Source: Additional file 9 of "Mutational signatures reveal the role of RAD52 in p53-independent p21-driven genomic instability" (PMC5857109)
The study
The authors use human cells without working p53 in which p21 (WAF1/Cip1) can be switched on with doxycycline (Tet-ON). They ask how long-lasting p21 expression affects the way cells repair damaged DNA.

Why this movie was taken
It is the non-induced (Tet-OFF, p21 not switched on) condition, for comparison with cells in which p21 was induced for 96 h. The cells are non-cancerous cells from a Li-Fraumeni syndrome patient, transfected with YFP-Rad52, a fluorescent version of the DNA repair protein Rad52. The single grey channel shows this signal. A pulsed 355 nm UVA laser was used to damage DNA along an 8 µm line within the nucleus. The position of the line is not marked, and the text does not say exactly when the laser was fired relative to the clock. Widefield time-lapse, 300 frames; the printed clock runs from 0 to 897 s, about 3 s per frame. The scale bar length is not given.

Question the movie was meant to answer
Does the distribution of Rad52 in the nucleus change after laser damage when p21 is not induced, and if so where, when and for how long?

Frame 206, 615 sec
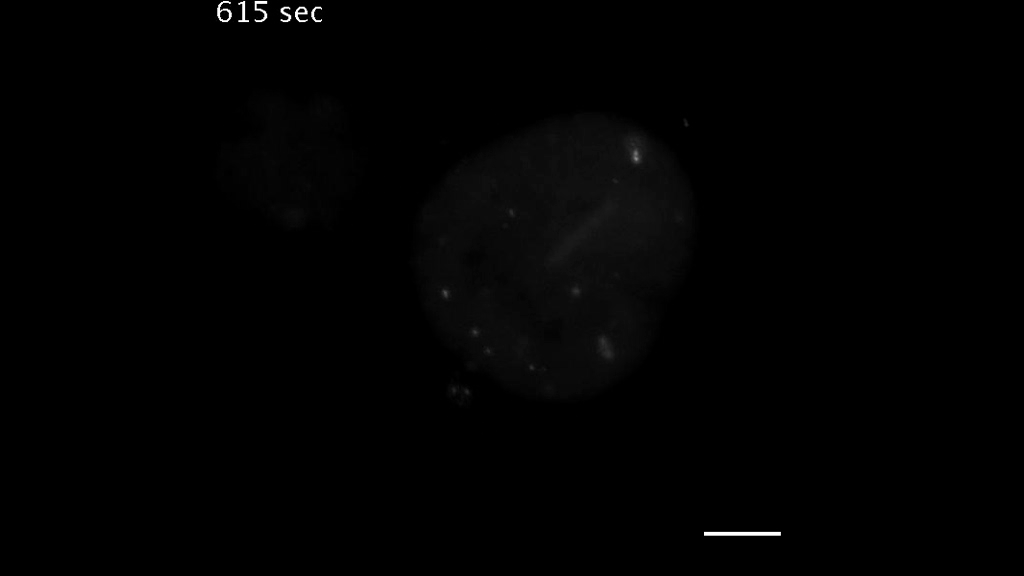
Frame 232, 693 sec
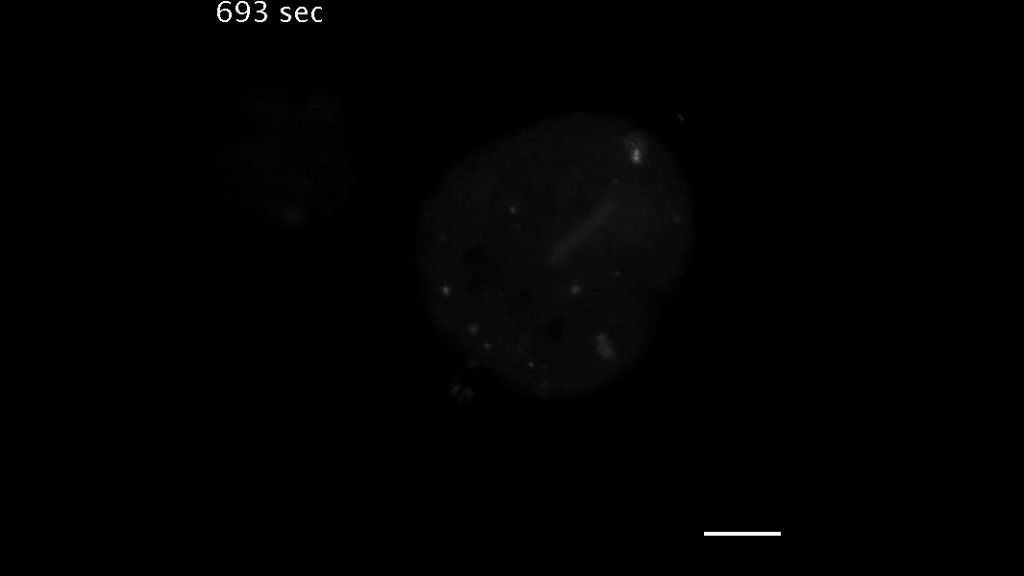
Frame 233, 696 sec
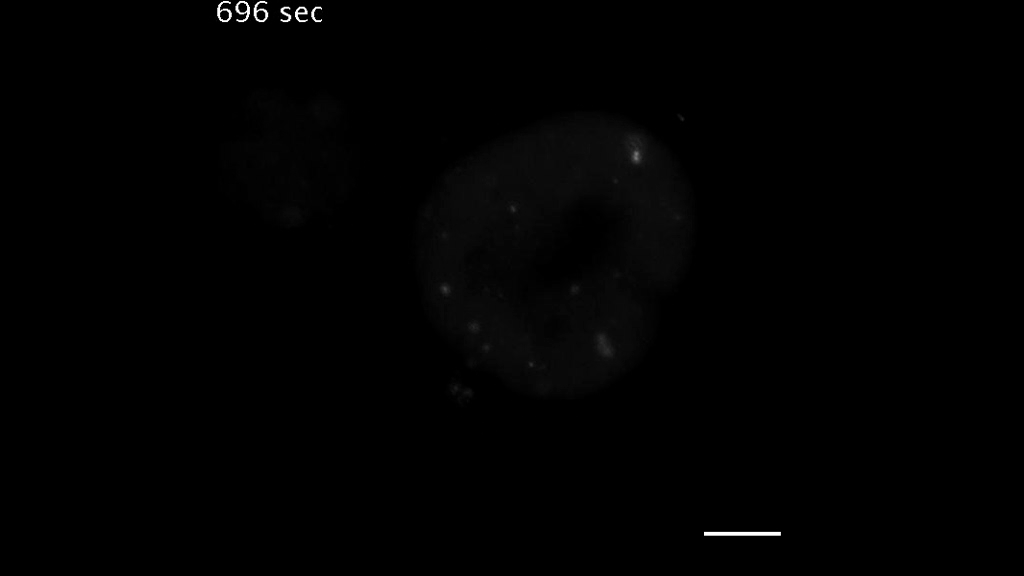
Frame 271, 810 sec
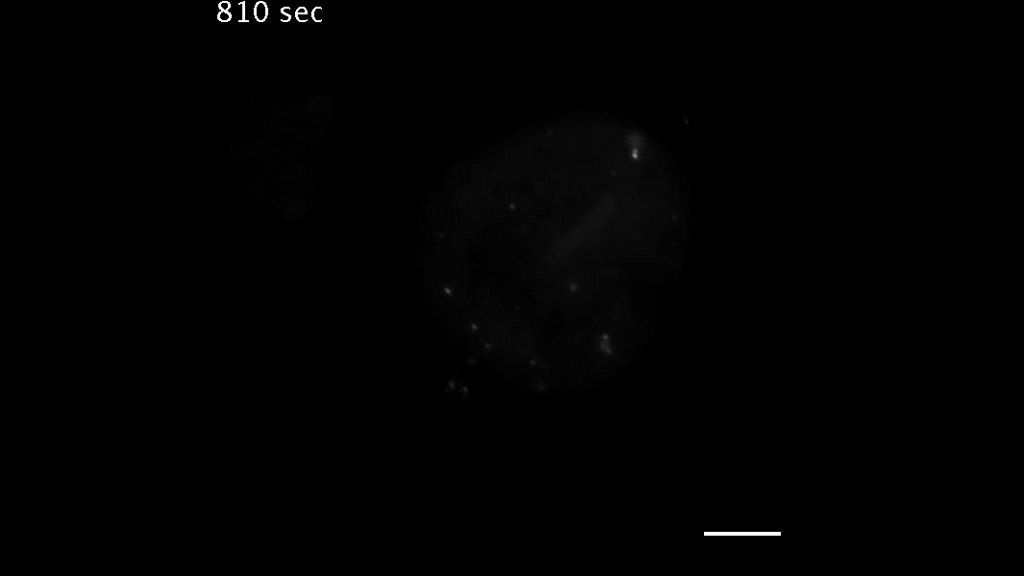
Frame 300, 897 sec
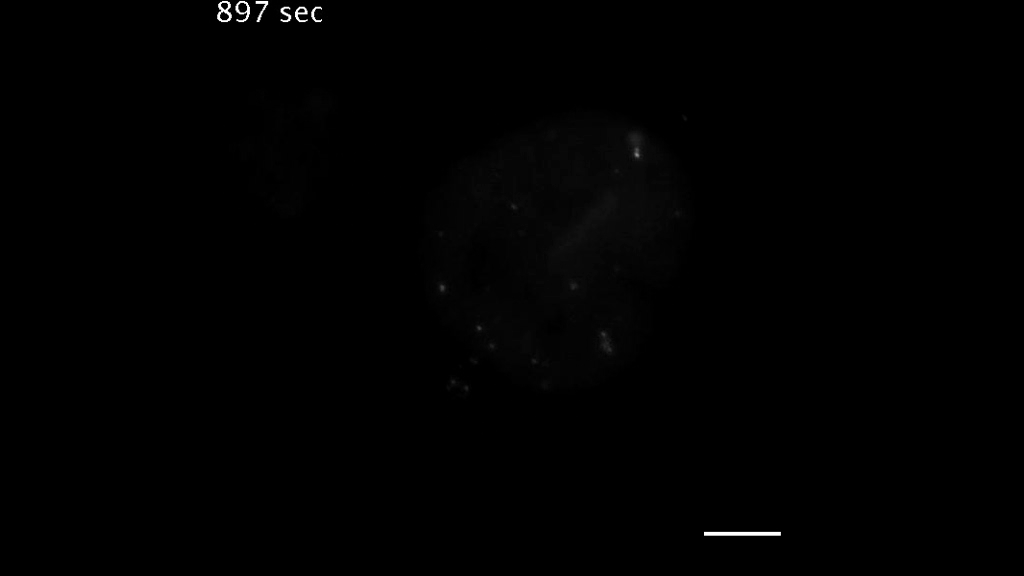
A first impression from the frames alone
A second strike beside an 11-minute-old track draws Rad52 first toward the new beam, then the balance returns to the old track. Seen: the line vanishes into a broad dark band at 696 s. The band falls at the same field position as the first one, but the nucleus had drifted by about half a track width. A line stands above the nucleoplasm again by 705-708 s. It is broader and displaced toward the new beam until about 741 s, and by about 800 s it is mostly on the older track. Established: UVA pulses can make fresh breaks, and a brief first Rad52 wave is known at laser tracks. Inference: one nucleus may hold young and old damage side by side, with the new site repeating the short first wave while the old one holds Rad52. It would also mean that existing damage does not use up the capacity for rapid capture. The background mentions no second strike. The lines overlap, and a focus change occurs over the same interval, so the reading is tentative.

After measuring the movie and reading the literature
A second laser hit widens a Rad52 line
In the one nucleus that was visibly hit by the laser twice, the Rad52 line came back wider, on one side only, toward the expected position of the new beam, and it stayed that way with no measurable return to the old track.

The finding rests on one nucleus struck twice. The deciding controls, a bleach-only pulse and two well-separated strikes, do not exist here, and the shape test that could be run did not discriminate.

The second strike is real. At frame 233 a broad band goes almost black within one 3 s frame, as at frame 9, at about the same place in the field. The nucleus had drifted in between, so a beam in the same place should fall 4-8 px to one side of the old track.

I registered frames to six foci. After the strike the line returns wider and displaced toward the beam: centre from +0.1 to +2.2 px by frames 235-238 and +3.4 px by 246-252, width from 13.6 to about 21 px. Dropping any one focus keeps the sign. Without fitting, only the beam-facing edge moves, from +7 to +12/13 px. The signal ratio between the sides goes from 1.1 to 2.0. In the lower-left part, where the lines should be farthest apart, two humps are visible for a while. The change starts before the focus sharpens at about frame 239.

The second half of the claim fails. The side balance is flat from frame 243 to the end (77/39 to 79/40), so no return to the old track is measurable. The slight slip in the fitted centre is within registration error. Nor is there a repeated short wave: the line recovers to a plateau and holds it.

The likeliest reading is fresh damage beside old damage, both reloaded by Rad52. It is inferred. Against it: total line signal recovers to 71% of its earlier value while whole-nucleus signal is at 72%, so the amount needs only bleaching and exchange; the end the beam should mostly have missed widened too; the predicted taper fits no better than others; and with fixed widths one broad line beat two. Chromatin spreading remains possible, and whether old damage uses up capture capacity is untested.

None of five other opened movies has a second localised strike. The paper mentions none in the passages read; its Li-Fraumeni plot in Fig. 5c ends near 600 s, before it. The nearest opened paper, PMC3408406, follows Rad52 after single irradiations in the passages read and cites a paper on competition that I could not open. The practical point: data after 693 s belong to a twice-hit nucleus.

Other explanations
1. Bleach and recovery on the old track only (about 0.15). For: total excess matches bleaching plus exchange (71% against 72%). Against: it should not widen the line toward the beam or change the side ratio from 1.1 to 2.0. No bleach-only control.
2. Spreading, distortion or movement of old-track chromatin by the second hit (about 0.15). For: the beam-missed end also widened; uniform separation fits as well as the predicted taper. Against: only one flank moved; a double hump is visible in the lower-left part.
3. Focus/tilt or registration error (about 0.1). For: foci sharpen near frame 239 and some were blurred at 233-238; the shift is only 2-4 px. Against: the shift is present at 235-238 and keeps its sign in every leave-one-focus-out fit.
4. Encoding or splicing artefact: rejected (<0.02). The dark band recovers progressively, foci remain in place, and the clock is continuous.
5. For the claimed return to the old track: registration drift and a fading background explain the small slip in the fitted centre; the model-free side balance is flat.

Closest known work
Nearest paper opened: PMC3408406 (Hable 2012, read in passages): live recruitment of Mdc1, 53BP1 and GFP-Rad52 to ion-induced foci; Rad52 foci took from under 10 min to hours. Single irradiations in the passages read. Same: Rad52 loading at localised damage in live human cells. Different: ions, no second strike on a nucleus already carrying a track. It cites Greubel 2008, 'Competition effect in DNA damage response', which I could not find in the open set; from memory that work irradiated the same nuclei twice. That is a lead only.
- PMC5857109 (source, opened in passages): same cell type, Rad52 loading on one UVA line; no second strike described or plotted.
- PMC4726120 and PMC4756852: search openings only; microirradiation methods, no sequential Rad52 strike seen there.
- PMC7924958 (yeast Rad52 moves within foci; search opening only): bears on mobility.
Left as new: only one unreported double-struck nucleus with a one-sided widening.

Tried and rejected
- Two-line Gaussian fits with fixed widths: one free-width shifted line fitted better in every post-strike window, so not used as proof; the mirror-side version was as good or better at 259-274. With free common width, two lines beat one, but predicted, uniform and reversed tapers were not distinguished (reversed slightly better at 235-238, 261-275 and 286-300); the mirror side was worse at 239-300 but slightly better at 235-238.
- The same fixed-width fit before the strike gives a new-line share of 0.00 at 215-226 but 0.04-0.19 at 89-212: a false-positive floor.
- Gaussian-area estimates suggested more line signal after the strike than before; model-free excess did not, so that idea was dropped.
- Small nucleus as a bleach-only control: dark stripe from frame 7 and no clear line after, but dim and faded; not a valid no-damage control.
- Line-to-nucleoplasm ratios late in the movie: the background looks clipped to near zero, so they are unreliable.

